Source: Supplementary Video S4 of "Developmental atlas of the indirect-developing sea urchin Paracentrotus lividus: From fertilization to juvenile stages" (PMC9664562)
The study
The authors describe and stage the development of this sea urchin from egg to juvenile, mainly by light microscopy of live specimens. The adult forms inside the larva as a rudiment on the left side of the stomach.

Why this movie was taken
It belongs to the description of the rudiment at the primary podia papilla stage. The larva is in left view, focused deep in the rudiment. Five primary podia (future tube feet), each with a stem and a flat papilla at its tip, lie in the vestibular cavity, alternating with groups of spine sacs. Each podium has an outer ectodermal layer and an inner layer from the left hydrocoel, enclosing a radial canal of the water vascular system. Single panel, transmitted light, no genetic treatment or fluorescent marker; larvae naturally contain red-pigmented cells. Larvae were reared at 18°C. There is no printed clock or scale bar; frame interval and scale are not stated.

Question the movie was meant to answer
What do the primary podia and their surroundings look like in the living rudiment, and does anything change over time?

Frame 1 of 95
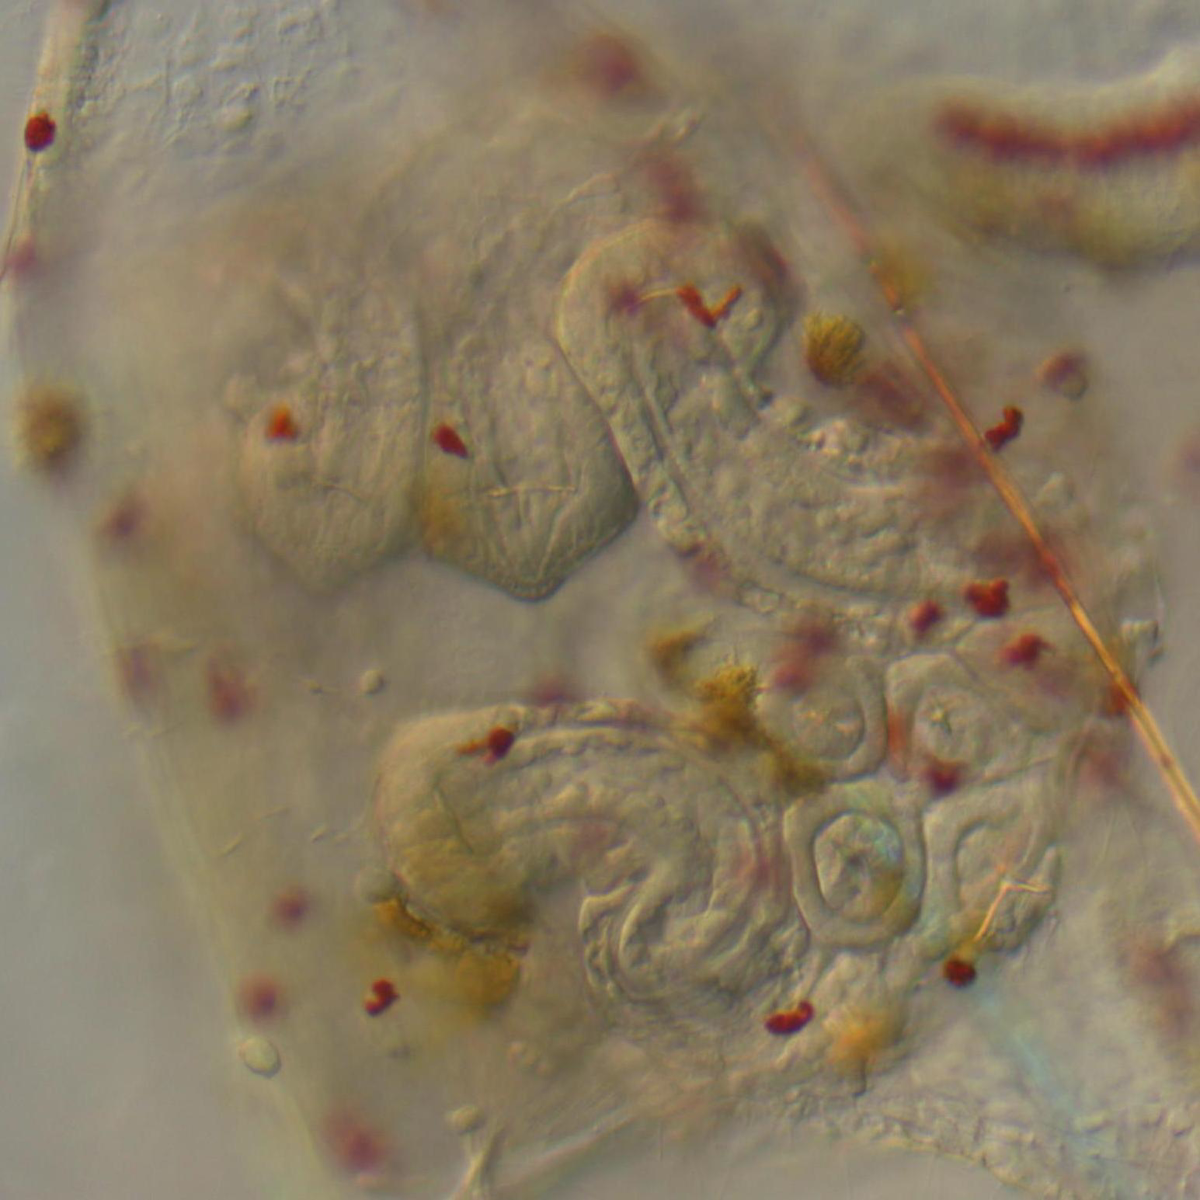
The adult sea urchin is forming inside its larva, and its first tube feet are already shaped as distinct organs within the vestibular cavity. Each primary podium is a tube within a tube: outer ectoderm surrounds a hydrocoel-derived lining and the radial canal. In later, functional tube feet, fluid pressure extends the stem and muscle in the lining shortens or bends it; whether these podia can already move is what the movie can test, since one frame cannot show it.

Here two podia lie side by side with broad, bluntly pointed tips facing the open cavity. A third is strongly bent, its layers separated by a clear line along the stem, and another curls on the opposite side with a folded inner layer, so the inner tissue probably has slack that extension could take up. Fine, bright, straight lines near the papillae are probably early skeletal spicules. Beside the curled podium, four rounded profiles with concentric walls fit a spine-sac group, some with star-like centres that suggest young spine skeleton. The larva still supports this tissue: a long skeletal rod crosses the body, and red pigment cells, compact or branched, are scattered through larval and rudiment tissue.

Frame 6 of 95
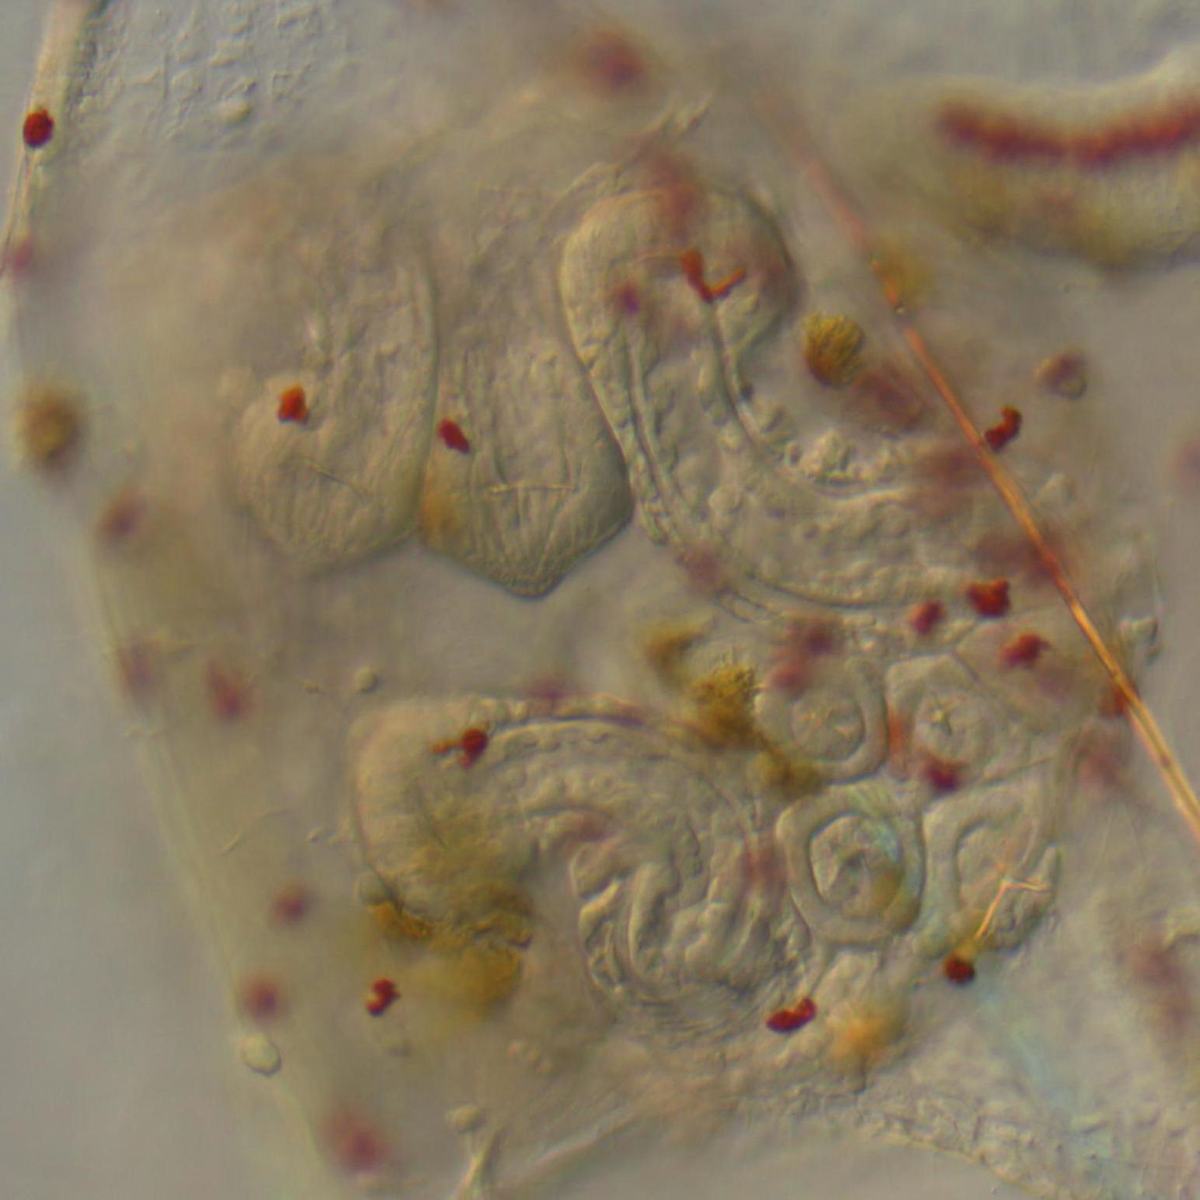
The primary podia are already motile, and they move independently of one another. The strongly bent podium has swung its rounded end further from the vestibular cavity's centre, and its stem now shows two clear walls around a longer, more open lumen, as expected if its canal is filling or the tissue is unfolding. The curled podium pushes its tip away from the spine sacs, carrying its pigment cell along while its inner folds rearrange. The leftmost podium draws back slightly, and its neighbour barely moves.

These shifts build up smoothly, while the spine sacs, larval rod and most surrounding pigment cells hold their places, so the whole larva is not being displaced. Contraction of the hydrocoel-derived lining, working against fluid in the radial canals, probably drives this. One podium shortening as others reach out would fit fluid passing between canals, but no flow is visible, and tilting through the focal plane may account for part of the apparent retraction.

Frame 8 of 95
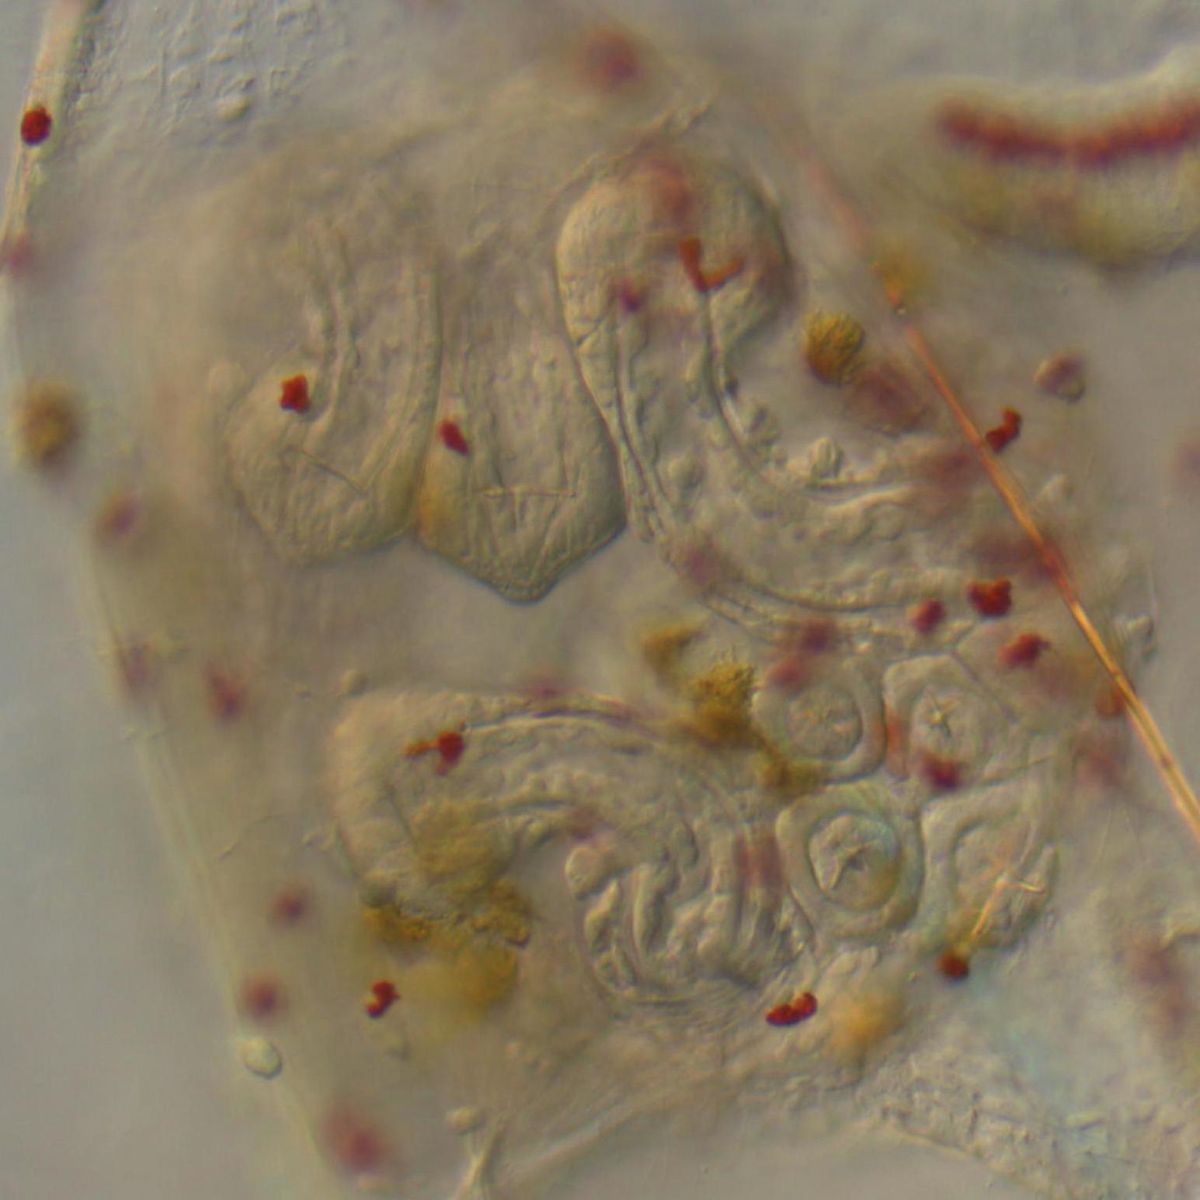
The podia keep moving, and the curled podium shows most clearly that it is lengthening. Its tip and the pigment cell behind it travel away from the spine sacs by about the same amount, while the spine sacs stay put. The end is therefore carried outward nearly as a unit, and the stem must supply the added length. The inner layer still has deep folds near the base, so slack remains there. Fluid pressing into the radial canal while the lining muscle relaxes would produce this, though no flow is visible.

The bent podium's rounded end also advances, and the two walls of its stem stand out more clearly. In the leftmost podium, the inner tube's walls have come into view as its papilla shifts sideways and slightly back, so tilting or rotation now seems at least as likely as true shortening. Its neighbour's tip moves only slightly, perhaps nudged by the podia it touches.

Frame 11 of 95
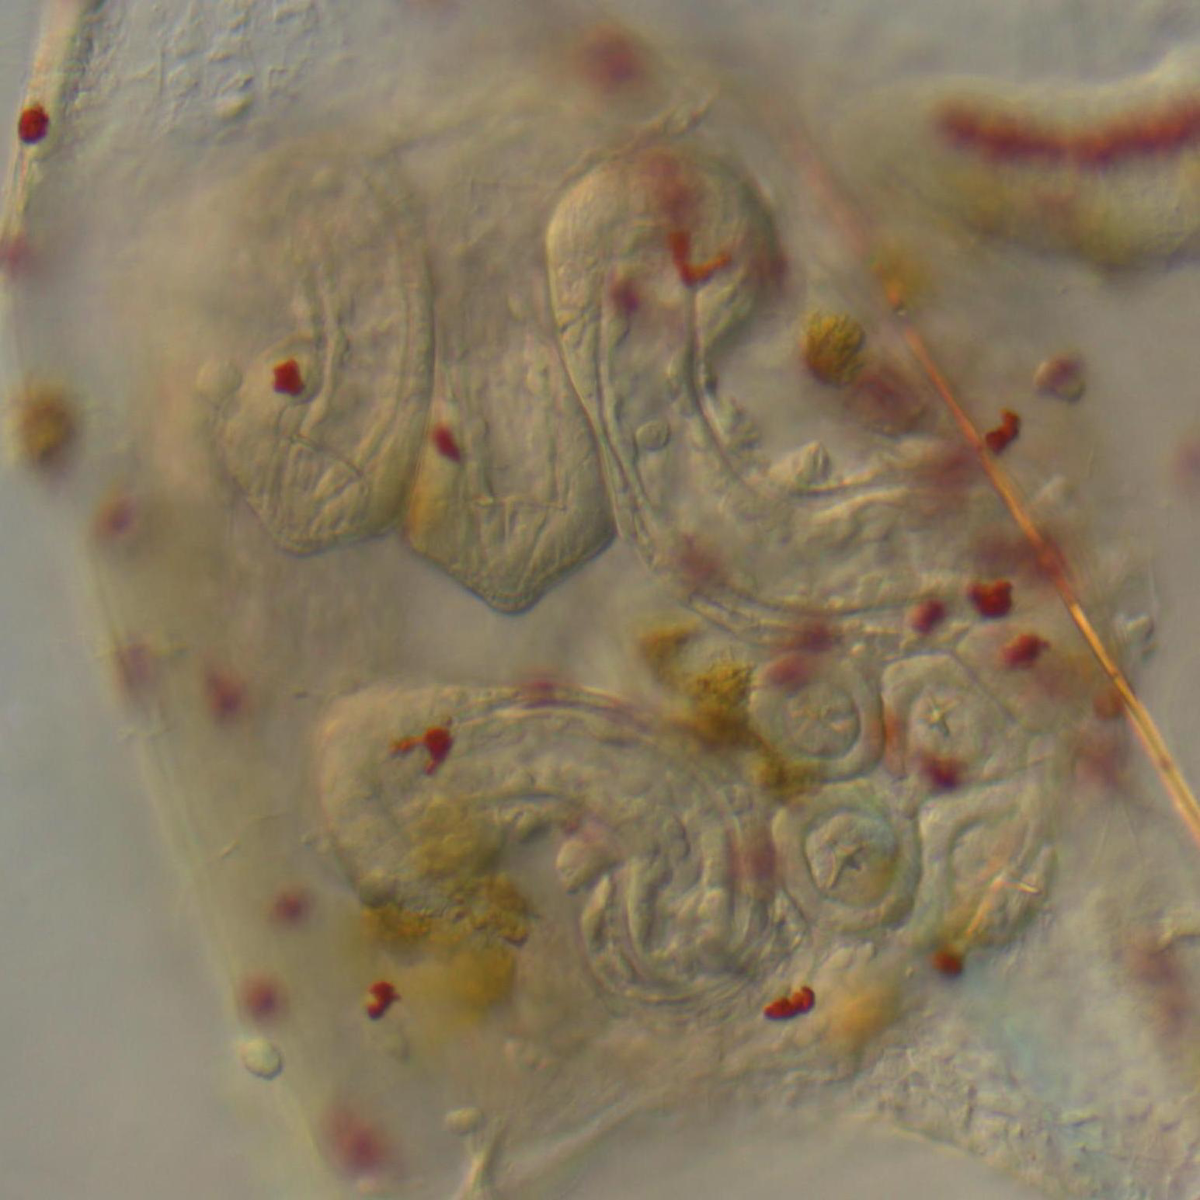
Fluid now appears to be moving inside the bent podium's canal, the first direct hint of the hydraulics suspected earlier. A small round body between the stem's inner walls, probably a free coelomocyte, travels steadily toward the rounded end, slowing as it goes. It moves much further than the walls beside it, so the podium's own shift cannot account for it. Flow toward the tip is the simplest reading, though a cell attached to a sliding lining could look similar.

The neighbour that had barely moved now pushes its pointed papilla into the vestibular cavity. Its spicules advance with the tip, while its pigment cell moves less, so the end region is probably lengthening. The leftmost podium draws back beside it, but its outer wall and spicules also sharpen, so it is still tilting through focus. The curled podium keeps extending slowly. The spine sacs shift only slightly, which fits the podia moving under their own muscle and fluid pressure.

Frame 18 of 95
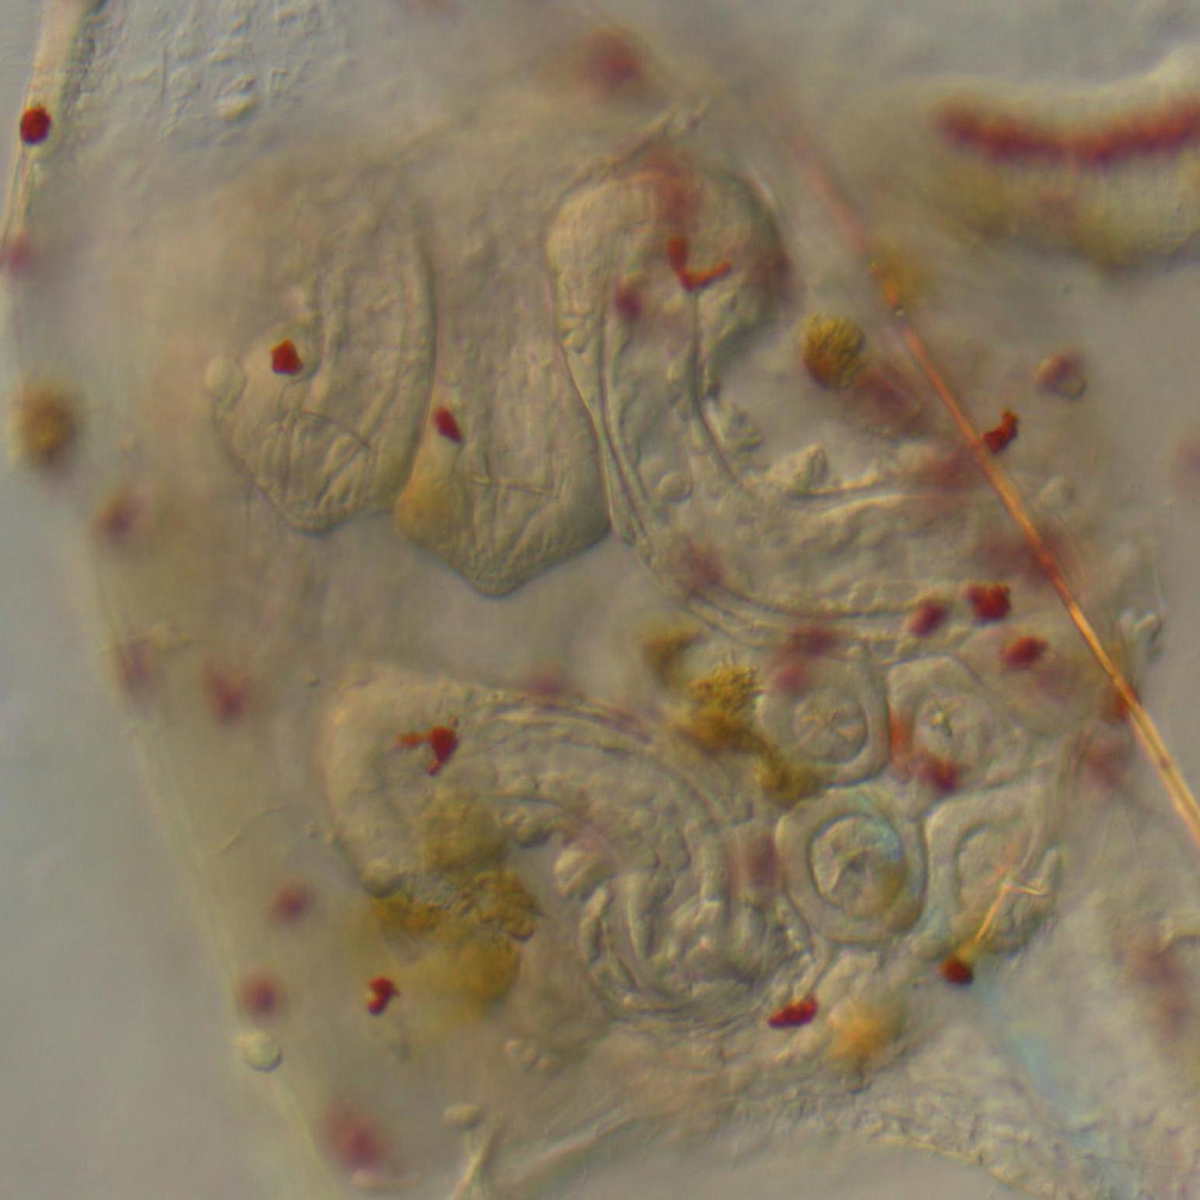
The podia switch from reaching out to withdrawing, and the motion in the bent podium's canal reverses twice. The small round body that had travelled toward the rounded end pauses, then moves back toward the base until about two frames before the end, and finally edges slightly tipward again. The stem's pigment cell hardly moves meanwhile, and the rounded end draws in only slightly. Back-and-forth travel favours a free coelomocyte carried by fluid, although a sliding lining is not excluded. Contraction of the lining near the tip could push fluid toward the base, and its relaxation could let fluid return.

The pointed neighbour edges forward a little longer, then pulls back late in the interval. Its spicules and pigment cell retreat by about as much as its tip, so the whole end is probably drawn in by shortening further down the stem. The leftmost podium withdraws too, so the movements are now more alike, perhaps through shared water-vascular pressure or common muscle activity. The curled podium stops extending and eases slightly back. The spine sacs shift a little but the larval rod holds, so some movement may belong to the rudiment as a whole.

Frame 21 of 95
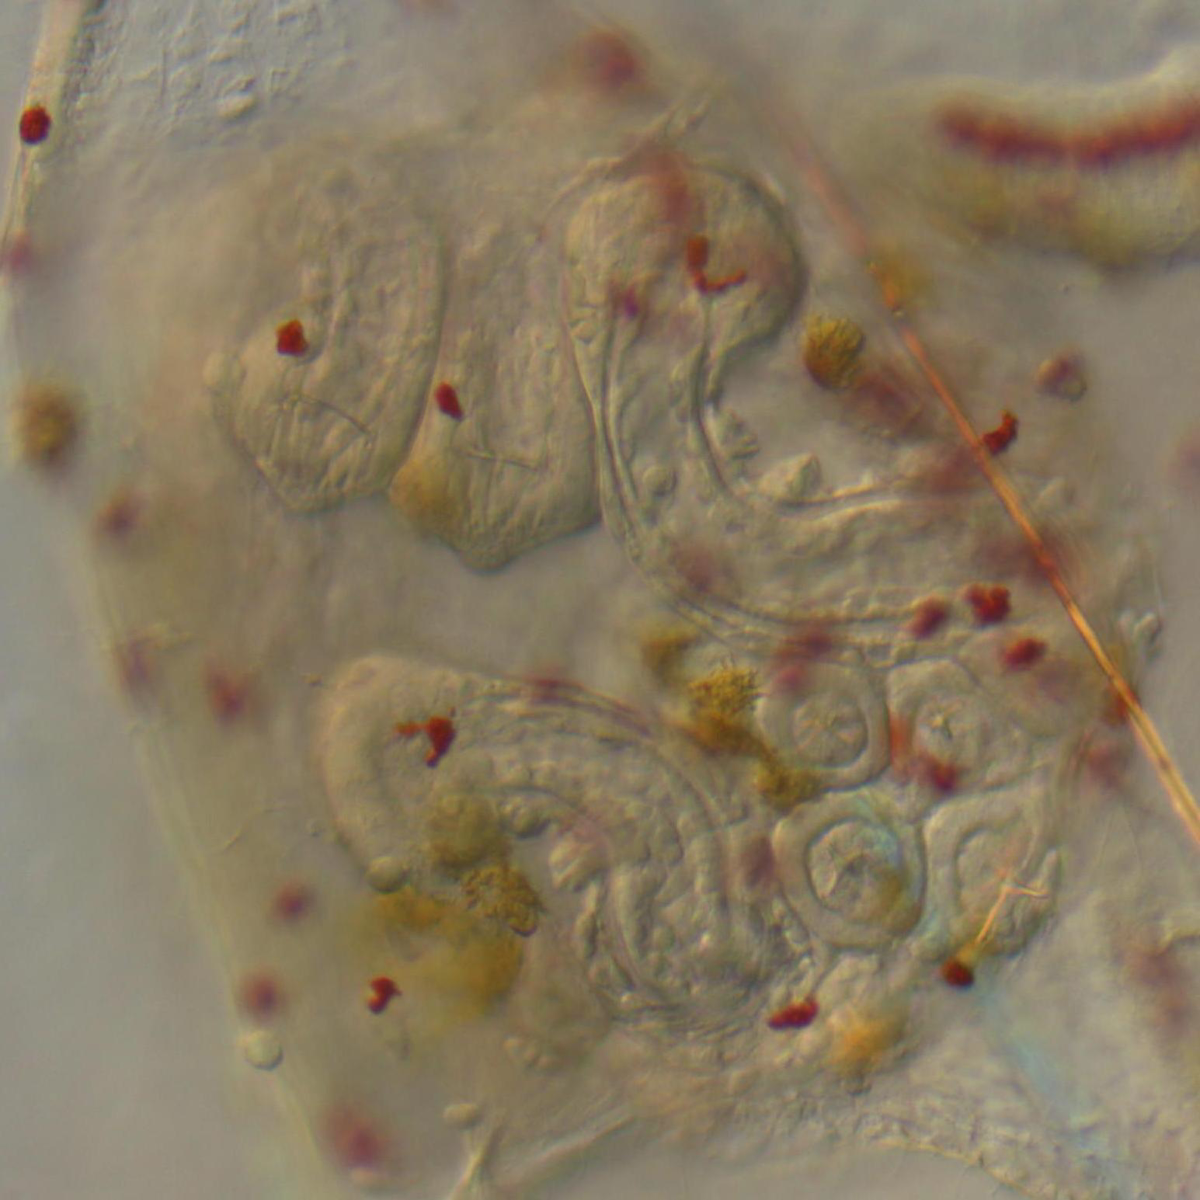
The two neighbouring podia keep withdrawing, now at a steady pace and almost in step. In each, the tip, fine spicules and pigment cell retreat by nearly the same amount, so the terminal region keeps its form and the shortening or tilting must lie nearer the base. The spine sacs and larval rod hold still this time, which weakens the idea that the whole rudiment is shifting and favours contraction of the podial lining.

The bent podium behaves differently: its rounded end swings toward the inner side of its bend, while the stem's middle shifts slightly toward the retreating neighbour. Uneven muscle contraction around the lining could bend it this way, although release of pressure from the neighbour may contribute. The round body in its canal moves mainly sideways with the stem walls and then nearly stops, so there is no clear sign of further flow toward the base. The curled podium's end shifts only slightly.

